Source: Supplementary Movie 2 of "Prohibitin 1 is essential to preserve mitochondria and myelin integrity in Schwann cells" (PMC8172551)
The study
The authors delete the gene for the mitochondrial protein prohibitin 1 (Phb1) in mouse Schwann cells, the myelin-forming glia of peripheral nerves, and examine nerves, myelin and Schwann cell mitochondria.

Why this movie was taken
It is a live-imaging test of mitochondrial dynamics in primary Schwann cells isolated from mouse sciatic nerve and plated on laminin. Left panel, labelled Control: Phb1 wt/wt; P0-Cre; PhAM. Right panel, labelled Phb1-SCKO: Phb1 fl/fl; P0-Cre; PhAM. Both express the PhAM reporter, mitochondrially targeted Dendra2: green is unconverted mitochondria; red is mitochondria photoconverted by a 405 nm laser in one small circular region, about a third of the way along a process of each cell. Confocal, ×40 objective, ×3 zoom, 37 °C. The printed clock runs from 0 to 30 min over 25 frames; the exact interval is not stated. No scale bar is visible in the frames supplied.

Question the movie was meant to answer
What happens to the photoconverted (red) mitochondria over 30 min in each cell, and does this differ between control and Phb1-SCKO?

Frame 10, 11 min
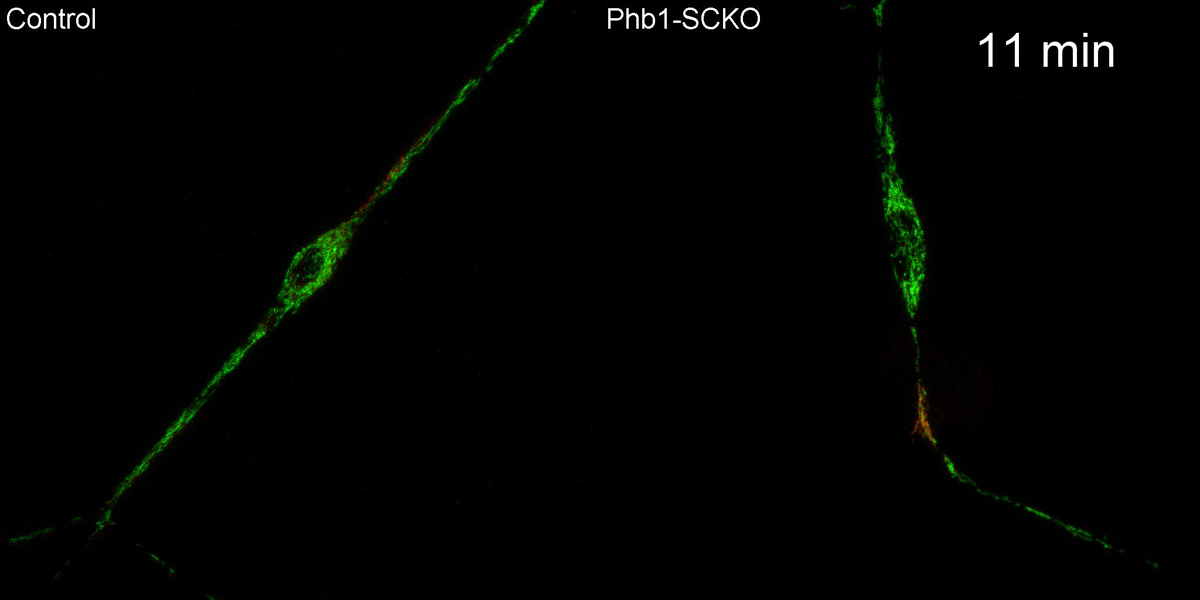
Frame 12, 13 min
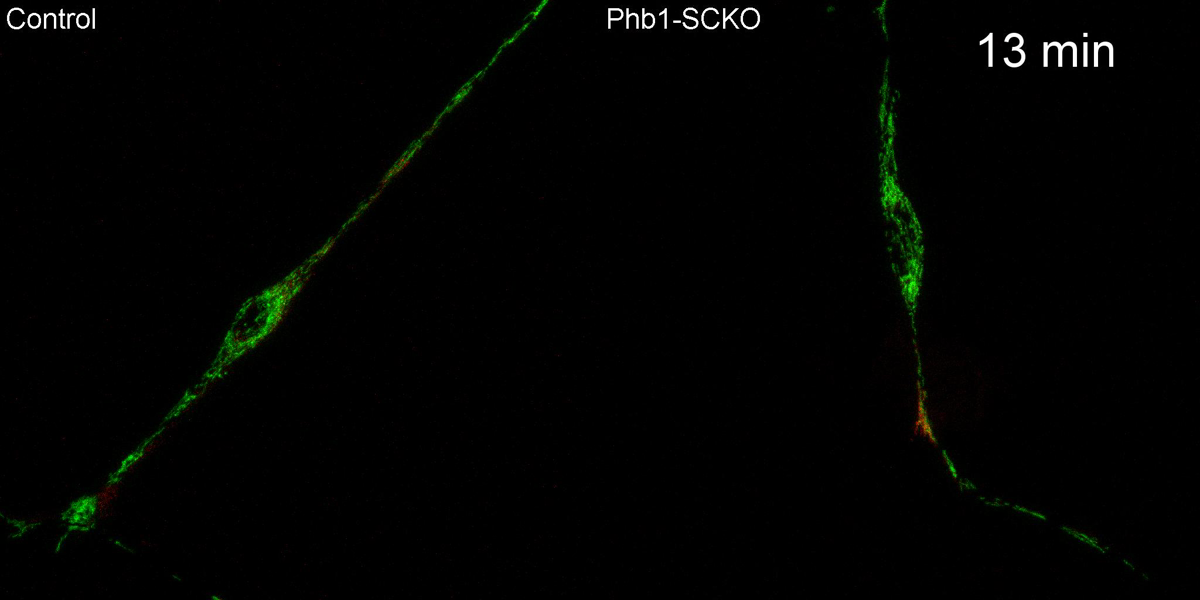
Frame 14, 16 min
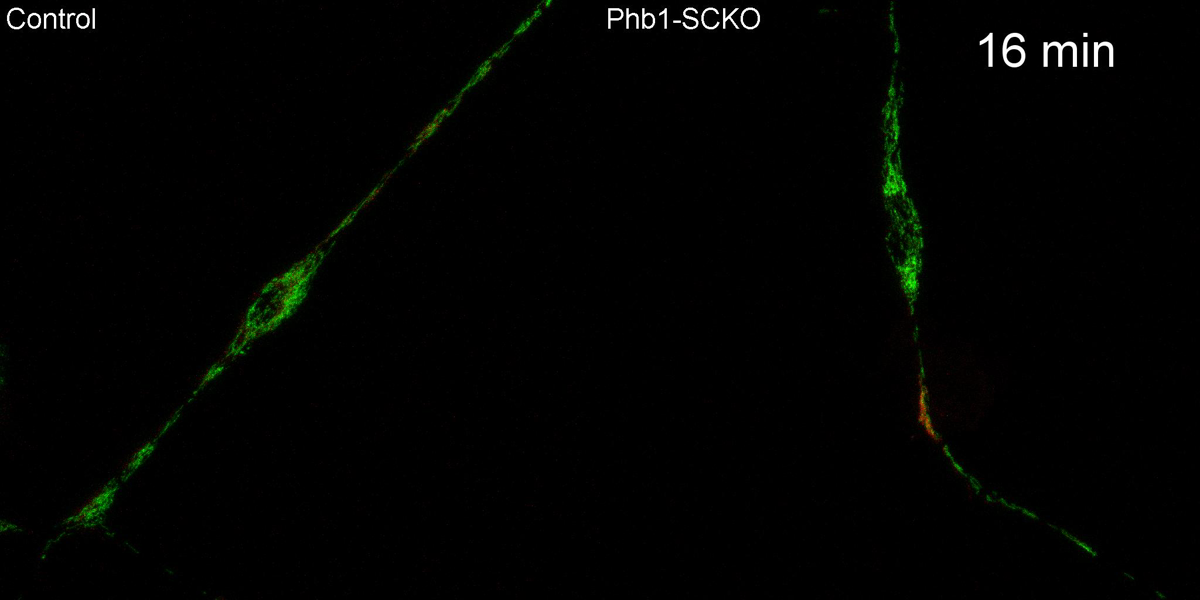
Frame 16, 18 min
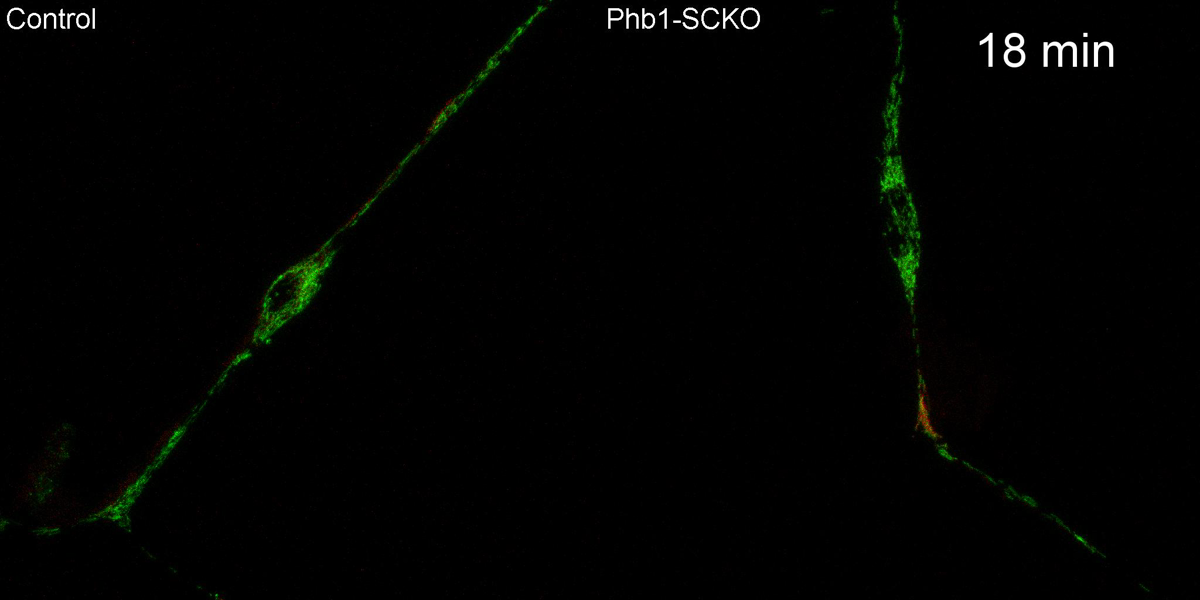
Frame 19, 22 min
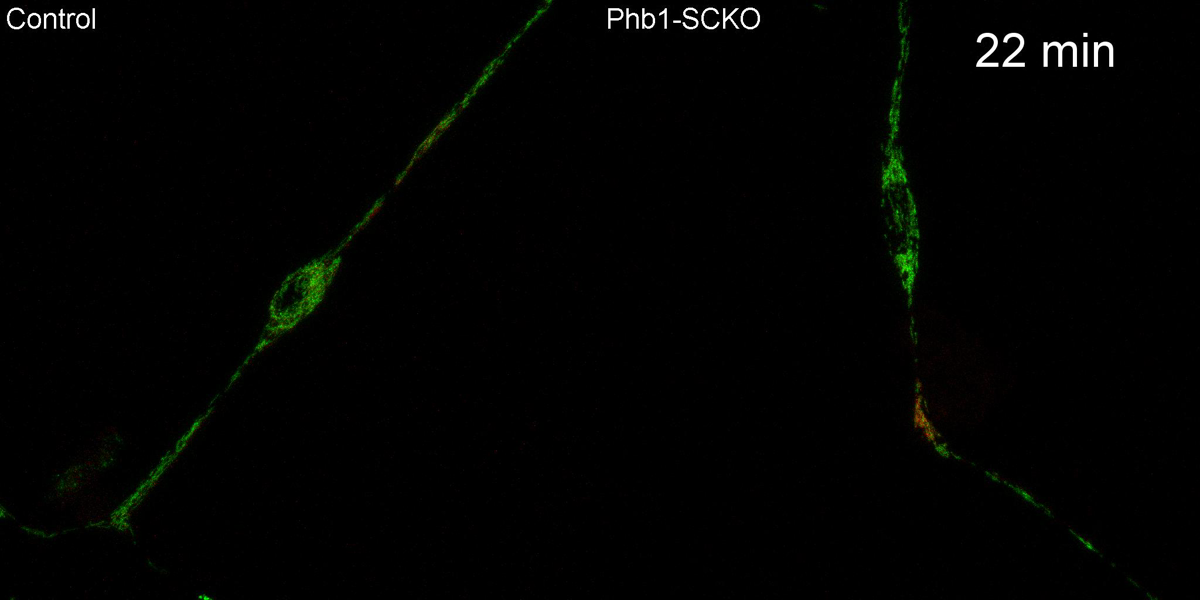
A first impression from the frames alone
A converted prong projects from the outer side of the bend, and the pool's shape follows the sharpness of the bend. Seen: at 10-15 min a prong of converted mitochondria points outward from the convex side of the bend. As the process smooths at 16 min the fork folds into a strand. When the kink sharpens at 18-22 min the pool widens into a wedge, and as it relaxes at 28-30 min it becomes a strand again. Established mechanics: a bent process under tension needs lateral support. Inference: an unlabelled membrane spur or adhesion may hold the bend and shelter mitochondria in a triangular widening, so local geometry could add to retention independently of PHB1.

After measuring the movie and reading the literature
Mitochondria briefly poke out at a bend
In one prohibitin-deficient Schwann cell, light-marked mitochondria splay for some minutes into a side prong on the outer side of a bend, and a smaller outward knob appears at a bend in a second such cell, but the clump's width does not reliably follow how sharp the bend is.

Two things were claimed for this knockout cell: that marked mitochondria send a prong out of the bend, and that the bend's sharpness sets the pool's shape and may shelter it. No membrane or adhesion is labelled, so the cause cannot be tested here. The shape claim could be tested, and it failed.

The prong is real, in one converted pool of one. A stub on the convex side opens into two or three thin filaments, clearest at frames 8-12 and present in red and green. Its reach rises from 10-14 px to more than 20 px, and an isolated particle sits beyond the tip in all eight frames from 10 to 17, well above background. It starts before 10 min and briefly returns after folding at 16 min.

The pool does narrow, widen and narrow again between frames 14 and 25. Angles centred on the pool made this look tied to the bend (rho 0.80-0.97, nine frames). With landmarks fixed outside the pool it weakens to 0.46-0.53, no better than shifted series (p 0.33-0.42), and over the whole movie it is about zero. The widest pool, at frame 11, occurs at a moderate bend.

The best reading is a small side protrusion or retraction fibre at a kink, with mitochondria entering its root. Support comes from Movie 3, where the knockout cell's other process kinks and a knob of unconverted mitochondria appears on the convex side (by eye), making two of two knockout cells. Mitochondria also fill forks and triangles in both control cells, at branch points, so the form needs no Phb1 loss. Neither control has an unbranched kink, so genotypes cannot be compared. A faint fixed haze on the concave side leaves a rival: a neighbour may prop the bend.

Little shows that the bend retains mitochondria. Pool red does not follow the angle, though it has a weak uncorrected relation to width (rho 0.43, p 0.03). The other knockout pool stayed grouped (0.76) on a nearly straight process, as one of the first reader's refuting conditions asks, in one cell. That pool moved about 44 px, the bent one 1 px net, so a small positional effect remains possible.

The paper's figure of this experiment shows this cell only at 0 and 30 min and reports lengthwise red signal. Mitochondria at branch sites are known in neurons, and thin lateral protrusions pull on axon shafts. What is left is a modest Schwann cell example. A membrane label and matched straight and bent conversions in both genotypes would settle it.

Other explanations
1. Bend propped by a faintly visible neighbour on the CONCAVE side (25-30%). For: a dim, nearly fixed haze lies there in every averaged epoch. Against: its outline is cut by compression blocks, contact is not shown, and it may be out-of-focus glow. Does not exclude a spur.
2. The apparent width-bend link is one shared slow cycle plus an angle measured on or beside the pool (about 75%). For: it falls to rho 0.46-0.53, shift p 0.33-0.42, with fixed landmarks and is about 0 over the whole movie. Against: 0.80-0.97 with pool-centred angles at frames 14-25.
3. Mitochondria loop out inside the shaft, no spur (20%). For: the straight knockout pool also splits in two strands. Against: the particle well beyond the shaft.
4. Artefact (under 3%): both channels, many frames, no saturation.
5. Retention mainly from impaired mitochondrial dynamics as the authors say (about 80%). For: peak red at the end 0.91 and 0.67 in 2 of 2 knockouts, 0.36 and 0.37 in 2 of 2 controls. Against or limiting: two cells per genotype; the control of Movie 3 kept 0.54 of its red in the fixed disc while the straight knockout kept 0.20, because that pool shifted 44 px by peak tracking; the bent pool ended 1 px from its start.

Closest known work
Nearest, PMC8916118 (opened, passages): cryo-ET of axon branches, organelles including mitochondria concentrated at branch sites, actin filopodia at premature branches. Same: mitochondria at branch bases. Different: neurons, frozen snapshots, no bend. PMC6134038 (opened, passages): stalled mitochondria at axonal branch points; neuronal, no mechanics. PMC5478281 (opened, passages): axon shafts under tension, force balance at a vertex, thin lateral protrusions that attach and pull; no mitochondria or glia in passages read. PMC8478418 (opened, passages): follow-up Phb1-SCKO paper using PhAM; no process geometry in passages read. PMC10958033 (not opened, abstract opening): mitochondria support branch stabilisation. Left as new: only the live view in Schwann cells of mitochondria entering and leaving a prong at a kink; none found in 10 or so searches of openly licensed abstracts.

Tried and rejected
My first report kept the width-bend link for the later episode and said Movie 3 had no bend to test; both are withdrawn. A fixed-landmark angle removed most of the link, and a kink with an outward knob was found in Movie 3. First width measure (minor-axis SD) gave rho 0.90 for frames 14-25 but is inflated by pool curvature. Short-range turn is measured beside the fork, so not independent of width. Soma-to-pool distance (161 to 202 to 175 px) follows mitochondrial redistribution in a cropped box, so not used as evidence of anchoring. In Movie 3 the pool-width/turn test at the near-straight pool gave rho -0.04 to 0.48, one of six with p 0.008 uncorrected; turns there are small and the outline fragments, so not used. The last two frames of Movie 3 are near-identical. Peak following in the Movie 2 control jumped to the soma at the end, so its following value is not used.

